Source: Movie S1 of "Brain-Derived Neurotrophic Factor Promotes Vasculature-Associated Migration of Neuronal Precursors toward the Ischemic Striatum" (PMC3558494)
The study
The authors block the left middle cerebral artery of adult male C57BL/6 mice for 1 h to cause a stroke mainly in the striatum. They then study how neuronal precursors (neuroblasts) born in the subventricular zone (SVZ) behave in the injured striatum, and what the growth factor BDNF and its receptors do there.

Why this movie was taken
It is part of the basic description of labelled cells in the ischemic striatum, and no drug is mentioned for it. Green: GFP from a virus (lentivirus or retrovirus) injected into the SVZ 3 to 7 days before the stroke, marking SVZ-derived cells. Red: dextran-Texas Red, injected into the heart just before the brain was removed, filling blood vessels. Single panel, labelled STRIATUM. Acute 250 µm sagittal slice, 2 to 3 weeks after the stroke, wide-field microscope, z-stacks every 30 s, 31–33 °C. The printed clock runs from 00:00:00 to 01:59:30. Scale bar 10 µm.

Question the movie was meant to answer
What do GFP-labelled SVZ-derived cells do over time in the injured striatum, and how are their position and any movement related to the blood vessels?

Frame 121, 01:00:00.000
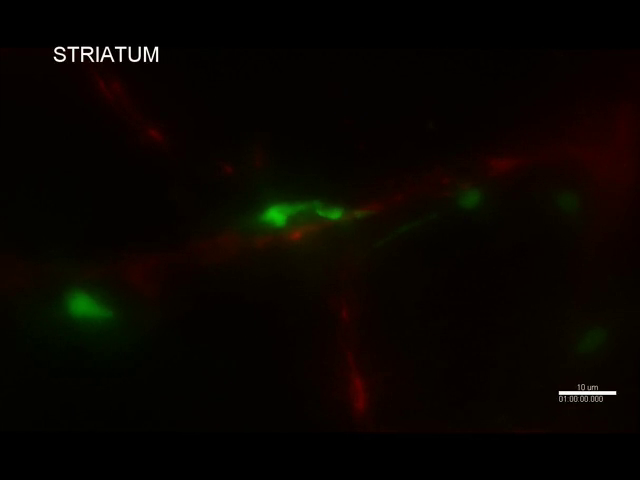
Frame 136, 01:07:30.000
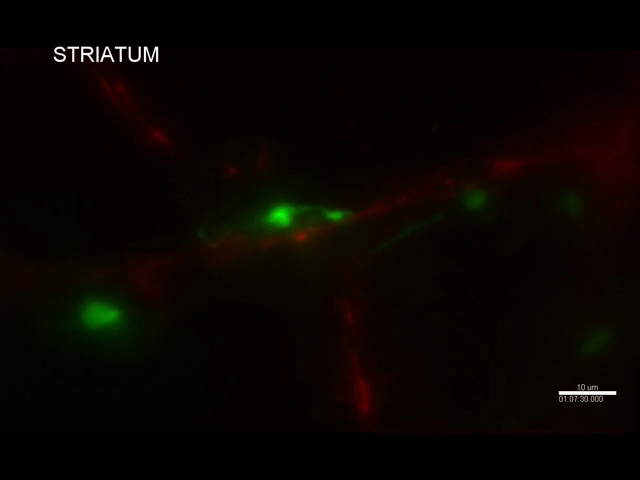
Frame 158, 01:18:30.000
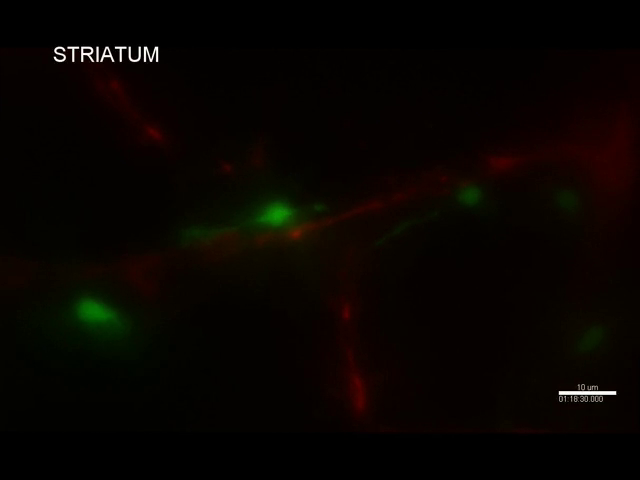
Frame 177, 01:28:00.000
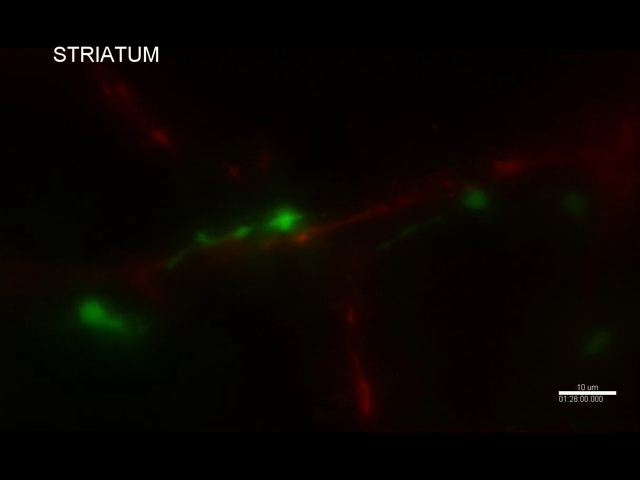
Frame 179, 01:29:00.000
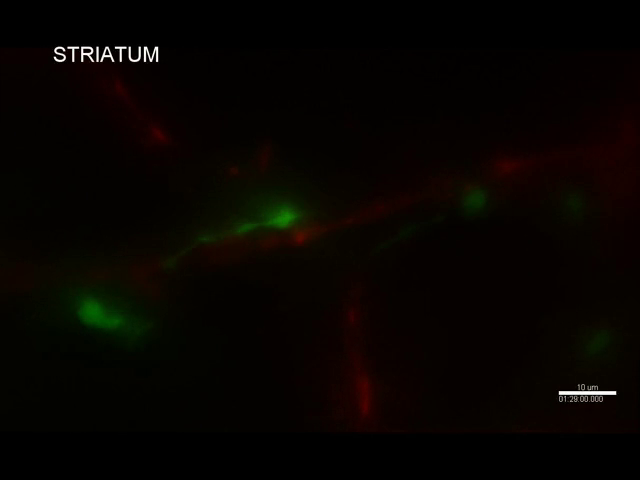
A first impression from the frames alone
Full polarity reversal by process exchange around a stationary soma, then reverse migration along the same vessel axis. Seen: the old front withdraws from about frame 121. A new process appears at the former rear by about frame 136 and becomes dominant by frame 177, while the soma stays put. Only after that does the soma travel about 28 µm back, past its starting point. The order is new front first, soma last. Established: neuroblasts alternate resting and moving phases, and other migrating interneurons can turn by swapping processes. Inference: the vessel supplies an axis, while direction is set by another signal or by internal polarity. If this is common after stroke, neuroblasts would patrol vessels back and forth, and a snapshot of cell orientation would be a poor guide to net migration.

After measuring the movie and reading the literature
Stroke-zone newborn neuron swaps ends and backtracks
In the injured striatum, one young neuron moving beside a blood vessel stopped for about an hour, pulled in its front arm, put out a new one from its back, and then moved back beside the same vessel past where it began.

The wider claims cannot be tested here: there is no centrosome or nucleus label, no 3D stack, no uninjured or off-vessel comparison, and only one event. It occurs in 1 of 1 migrating cell in Movie S1 and in 0 of 4 tracked cells in Movies S2 and S3.

The event itself is seen clearly. A young neuron born in the subventricular zone, moving beside a vessel in stroke-damaged striatum, reverses direction. After correction for drift (at most 1.4 µm), the soma advances 17.7 µm, stays within about 1 µm for an hour (frames 58-178), then returns 27.0 µm and ends 9.3 µm beyond its start.

During the pause the leading process starts to shorten at about frames 113-118, condenses into a bulb and is gone by about 175. A ring-like growth cone appears behind the soma at frames 133-134, is linked to it by a thin shaft, and reaches about 22 µm behind by frame 164. For about 20 min the cell has processes at both ends. Then the soma moves into the new one. The first reader's order and distances hold, with two refinements: withdrawal starts slightly earlier, and the process may be a revived trailing process, since rear extensions are visible at frame 58 and faintly at 105 and 128-131.

Some measurements limit the reading. A focus-like step at frame 178 makes the start of soma movement uncertain, though the swap precedes it and the large run follows it. The soma centre lies 1-4.4 µm from the vessel ridge, above 3 µm at 8 of 11 points, so "beside the vessel" is safer than "on it". A second cell is unlikely, because the soma follows the new process.

Cause is untested. That the vessel supplies an axis but not direction is consistent with this cell only; patrolling is speculation. One Movie S2 cell turns back by bending or branching its leading process, a different mechanism.

The paper supplies most ingredients: resting cells probe in different directions, the soma follows a stabilised process, headings look random, and Fig. 6A shows a resting cell exchanging processes. The passages I read do not report the return trip. Figs 1-4 and S1 were not opened. The nearest paper opened, on cortical interneurons, describes the same sequence of new process, nuclear movement and retraction.

I judge this a real, clean example of a known behaviour. What is left as new is the setting, and older work I could not retrieve may cover even that.

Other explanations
1. Rear process belongs to another cell. For: it appears as a faint ring before its link to the soma is clear (frames 133-135), and there are no 3D data to exclude it outright. Against: the shaft then joins the soma, and the soma moves along it. About 3%.
2. Drift, focus or splice artefact. For: the step at frame 178. Against: the swap is complete before it, drift is at most 1.4 µm against 27 µm of travel, and other green cells do not move with it. About 1% for the event; about 40% that the step affects the apparent onset of soma creep.
3. Slice deterioration or phototoxicity triggers the turn. For: acute slice, long imaging, fading signal. Against: the cell then migrates at a similar peak speed. Untested, about 20% as the cause.
4. Ordinary exploration: a resting neuroblast samples with processes, one stabilises and sets the next move. This is the paper's own description and fits fully. About 70% as the cause; not an alternative to the reversal itself.
5. Repulsion or a lost track beyond the old tip. Not testable here.

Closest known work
Nearest opened outside the source: PMC10695954 (opened in part, 2023). In migrating embryonic cortical interneurons a new process forms at the soma or swelling, the centrosome selects it, the nucleus migrates into it and the former leading process retracts, "comprising polarity reversals". Same choreography; differs in being embryonic cortical interneurons, with no stroke and no vessel.
PMC3558494 (opened, source): same cells; process switching in a resting cell, random headings and vessel tracking, but in the passages read no swap followed by return.
PMC2780296 (opened in part, 2009): about one third of motile SVZ cells show local exploratory motility (citing Nam 2007); no process exchange on a vessel in the passages read.
PMC7838331 (opened in part, review): the keyword passages gave no adult neuroblast reversal on vessels.
PMC8583928 (search result only, not opened): review of vessels and neuroblast migration.
Left as new: only the setting, one adult SVZ-derived cell in stroke-injured striatum completing the known swap and returning beside the same vessel. Leads from memory that the searches did not return, on turning RMS neuroblasts and on SVZ cells in ischemic striatum, may already contain this.

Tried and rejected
Phase correlation on whole red frames returned zero shift at every sampled frame but the last blank one; replaced by patch NCC, which does detect shift. Two scripts failed (the latter gave only the scale bar). Weak early rear hits (frames 101 and 128) were not used as proof of a process. Fig. 6A and 6B were compared by eye with Movie S1 and do not match its field. The Movie S2 U-turn was rejected as a repeat because the leading process bends or branches. Searches found no exact match in adult neuroblasts. Tests that the wider claim needs and that cannot be run here: centrosome and nucleus labelling, 3D stacks, uninjured and off-vessel cells, and reversal counts over many hours.

